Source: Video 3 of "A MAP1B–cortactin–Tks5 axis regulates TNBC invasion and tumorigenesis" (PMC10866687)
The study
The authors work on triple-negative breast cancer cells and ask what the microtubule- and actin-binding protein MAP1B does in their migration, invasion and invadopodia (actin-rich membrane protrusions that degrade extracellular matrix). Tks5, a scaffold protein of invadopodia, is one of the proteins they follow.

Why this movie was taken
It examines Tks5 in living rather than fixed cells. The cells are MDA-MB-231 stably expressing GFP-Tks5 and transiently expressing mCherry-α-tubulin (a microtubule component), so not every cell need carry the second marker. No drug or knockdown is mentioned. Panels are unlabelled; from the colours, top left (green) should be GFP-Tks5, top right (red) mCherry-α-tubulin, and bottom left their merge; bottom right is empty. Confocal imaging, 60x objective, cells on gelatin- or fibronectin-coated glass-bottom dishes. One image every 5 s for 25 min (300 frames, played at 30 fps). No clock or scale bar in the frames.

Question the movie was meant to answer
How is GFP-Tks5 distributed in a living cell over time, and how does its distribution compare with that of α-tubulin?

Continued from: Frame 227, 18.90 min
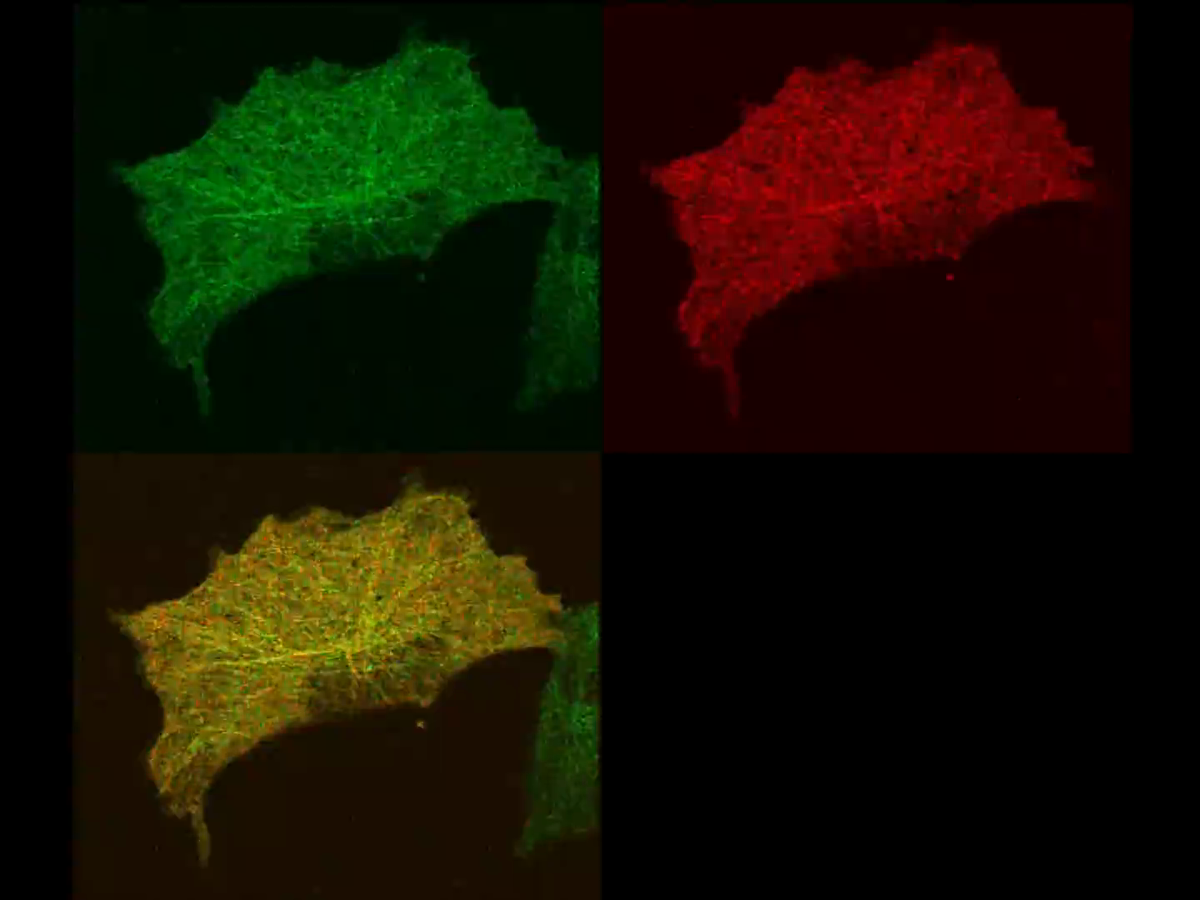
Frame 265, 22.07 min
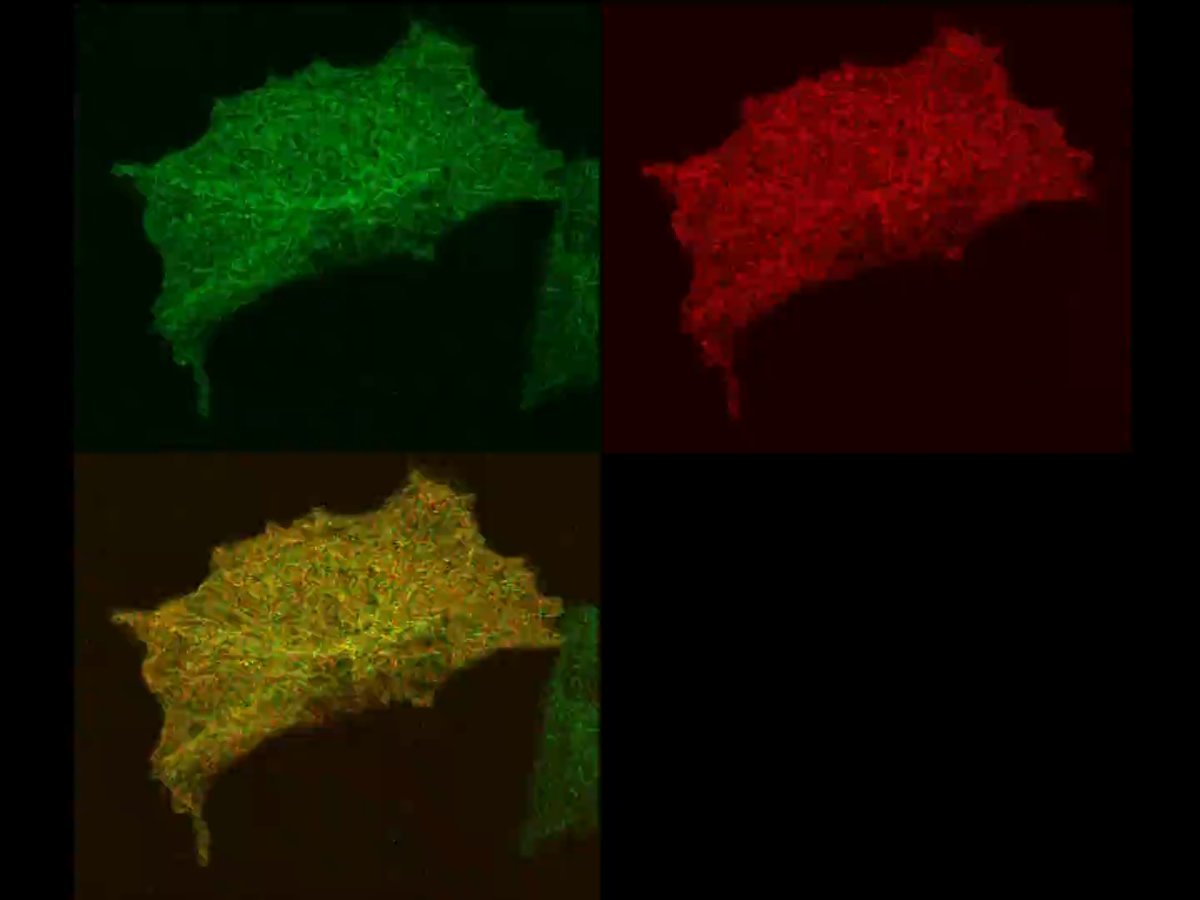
The cell loses the long, straight Tks5 strand while keeping the focus beside the nucleus from which it ran. The strand is still clear at 20 min and has largely faded by 20.7 min. By about 21.5 min a gently curved bundle instead runs from the focus toward the base of the far lateral process. α-Tubulin loses the straight strand at the same time and shows the same curved bundle. This parallel rearrangement supports Tks5 following a microtubule bundle, which probably splayed, bent or left the focal plane; nothing here shows depolymerisation or Tks5 detaching.

The margin keeps exploring. Between the central protrusion and the far lateral tip, a faint veil fills with both markers by 22 min, giving a broader shoulder and again placing thin lamella before cytoplasm. The corner lobe's veil likewise becomes a filled point, and the far tip extends as a narrow, blunt-ended process. The point below the nucleus becomes a knob while the outside speck, which had edged closer to the cell, fades, leaving its origin unresolved. The body stays put. The Tks5-rich spot over the nucleus is dimmer but still in place; overall Tks5 signal has also dimmed in both cells, so this need not mean disassembly.

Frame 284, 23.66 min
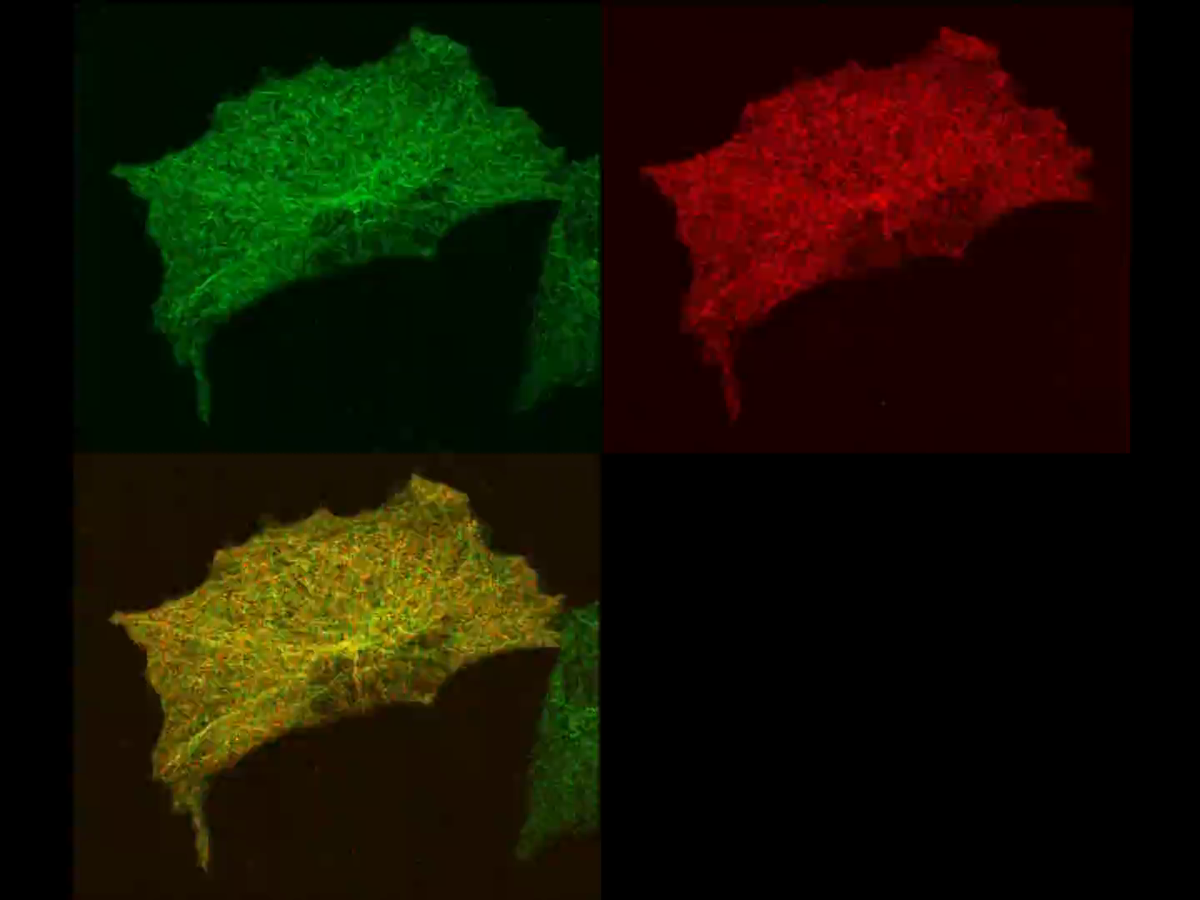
The cell again shows its Tks5 as an aster centred beside the nucleus, with strands reaching toward both lateral sides and over the nuclear region. From about 22.9 min the nuclear region stands out as a darker patch crossed by fibres. α-Tubulin shares the bright focus and the strand running from it toward the concave edge, which supports Tks5 lying along microtubules that radiate from a probable centrosome. The strands probably pass above or below the nucleus. At 23.66 min both markers brighten abruptly, and Tks5 also brightens in the neighbour, so a change in focus or imaging explains the sudden crispness better than new Tks5 binding.

The far lateral process loses its narrow neck by about 22.9 min and becomes a tapered wedge containing both markers, probably as lamella fills its base. The knob below the nucleus sharpens to a point. Faint veils persist along the convex margin, while the body stays put. The Tks5-rich spot over the nucleus remains where it was, without tubulin enrichment.

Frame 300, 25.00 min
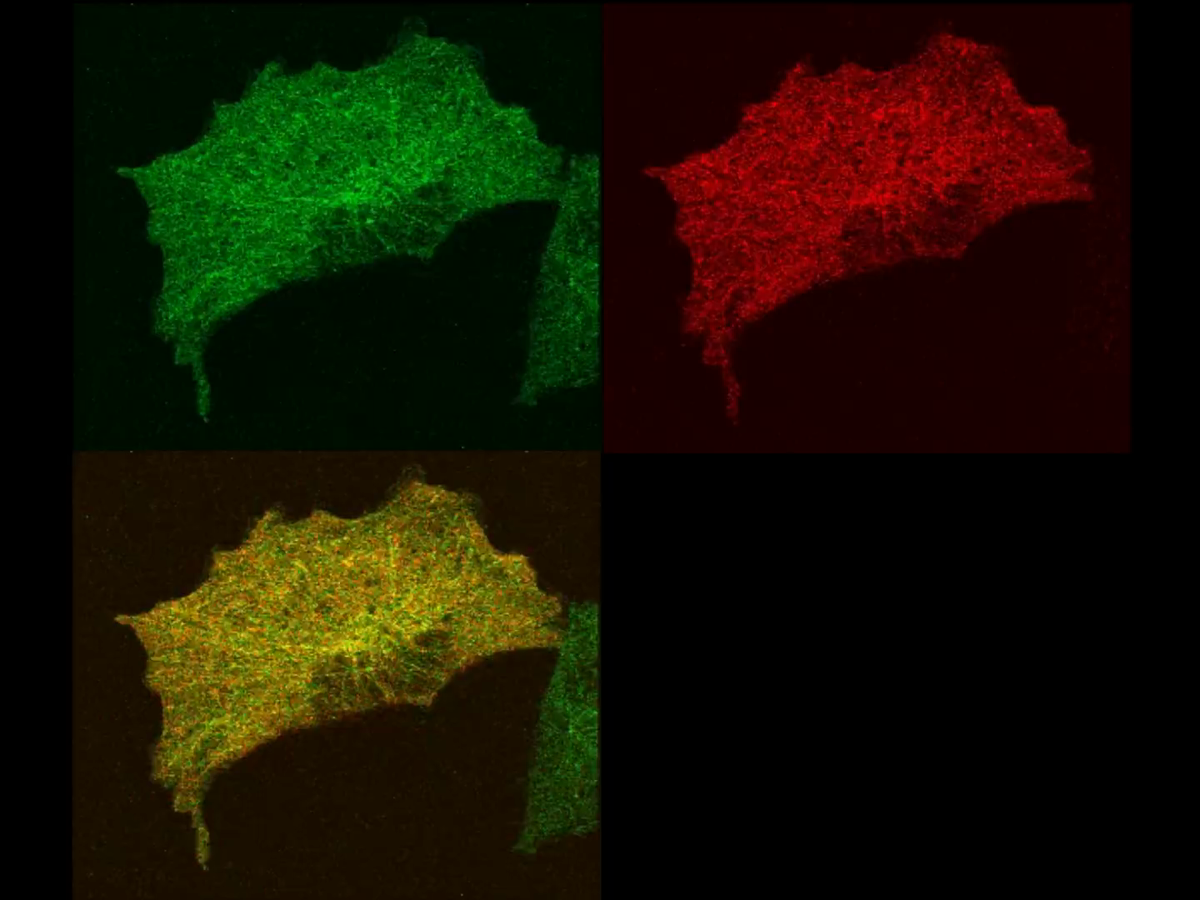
The cell ends the movie with Tks5 still arranged as an aster beside the nucleus. Several strands fan across the nuclear region, which darkens in both markers as its outline becomes clearer from about 24.1 min. α-Tubulin shows a similar short fan from the same focus, extending the match from one strand over the nucleus to several. This supports Tks5 lying along microtubules from a probable centrosome, although a shift in focus could reveal both nucleus and strands. The grainier last frame probably reflects changed video compression, not Tks5 dispersing.

The convex margin is still exploring: a veil beside the central protrusion, faint at about 24 min, becomes a pointed projection containing both markers by 25 min, again lamella before cytoplasm. The corner lobe's tip recedes slightly beneath a new veil, and the far lateral wedge narrows.

Over 25 min the body barely moved. Tks5 was mostly cytoplasmic and fibrous, matching tubulin on the clear strands and in much of the finer pattern. One Tks5-rich spot over the nucleus stayed put from about 3 min to the end without tubulin enrichment; whether it is an invadopodium cannot be told without actin or matrix labels.

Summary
Tks5 is known from other work as a scaffold for actin-rich invadopodia. In this unperturbed MDA-MB-231 cell it stayed mostly in the cytoplasm, low in the nucleus, with part of it on fibres fanning from a zone beside the nucleus. α-Tubulin showed the same fan from the start. By 16.6 min the fibres formed a star around one focus, probably a centrosome. A long straight strand carrying both Tks5 and α-tubulin stood out at 17.7–20 min, had largely faded in both by 20.7 min, and gave way to a curved bundle, again in both. At 25 min both markers fanned from the focus across the nuclear region. Separately, one small Tks5-rich spot over the nucleus appeared by about 3 min and stayed in place to the end without tubulin enrichment.

Meanwhile the cell explored without translocating. Its corner lobe spread at 4 min, split by 7.4 min, refilled by 9 min and then slowly receded and blunted until about 16 min. A vacuole, probably a macropinosome, appeared behind it at 7.4 min and moved inward. Later veils filled into protrusions at 18, 22 and 25 min. Actin assembly and contractility probably drove this, but neither was labelled.

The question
The movie answers it well for this one cell: Tks5 is cytoplasmic and fibrous throughout, and its fibres coincide with α-tubulin. When neighbouring frames are averaged to reduce noise, the fine patterns of the two markers correlate at about 0.7 throughout. This falls to about 0.4 when they are compared 2 min apart and to about zero when one is displaced, so Tks5 and microtubules rearrange together. The clearest single examples are the long strand, its shared loss, the curved bundle and the fan over the nucleus. The neighbour has fibrous Tks5 with almost no mCherry-tubulin, which argues against bleed-through in either direction.

Organelles that exclude both markers contribute some of the correlation, but it remains about 0.5 when only the brighter Tks5 structures are used. Co-alignment cannot show direct binding or a role for MAP1B. The fixed spot shows that not all Tks5 structure follows microtubules.

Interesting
1. The Tks5-rich spot stays fixed for about 22 min while the microtubules around it rearrange. It could be an invadopodium under the nucleus, an intranuclear body, an aggregate or a trapped vesicle. I am sure of its persistence and not of its identity. Z-stacks with a cortactin or LifeAct label on fluorescent gelatin would decide.

2. Thin veils repeatedly precede filling by both markers (7.4–8, 9, 18, 22 and 25 min), and one ruffling lobe is followed by an inward-moving vacuole. Actin may build a lamella that microtubules later enter, and folding ruffles may trap fluid. I am fairly sure of the order but unsure of the causes. Imaging LifeAct, EB3 and a fluid-phase dextran together, with Arp2/3 inhibition, would test both.

3. The straight Tks5–tubulin strand gives way to a gently curved bundle within about 2 min. Microtubules may buckle or be swept by contractile or retrograde forces, or a different bundle may have come into focus. I am fairly sure both markers change together but have low confidence in the cause. Faster z-stacks with a microtubule dye, with and without blebbistatin, would test this.

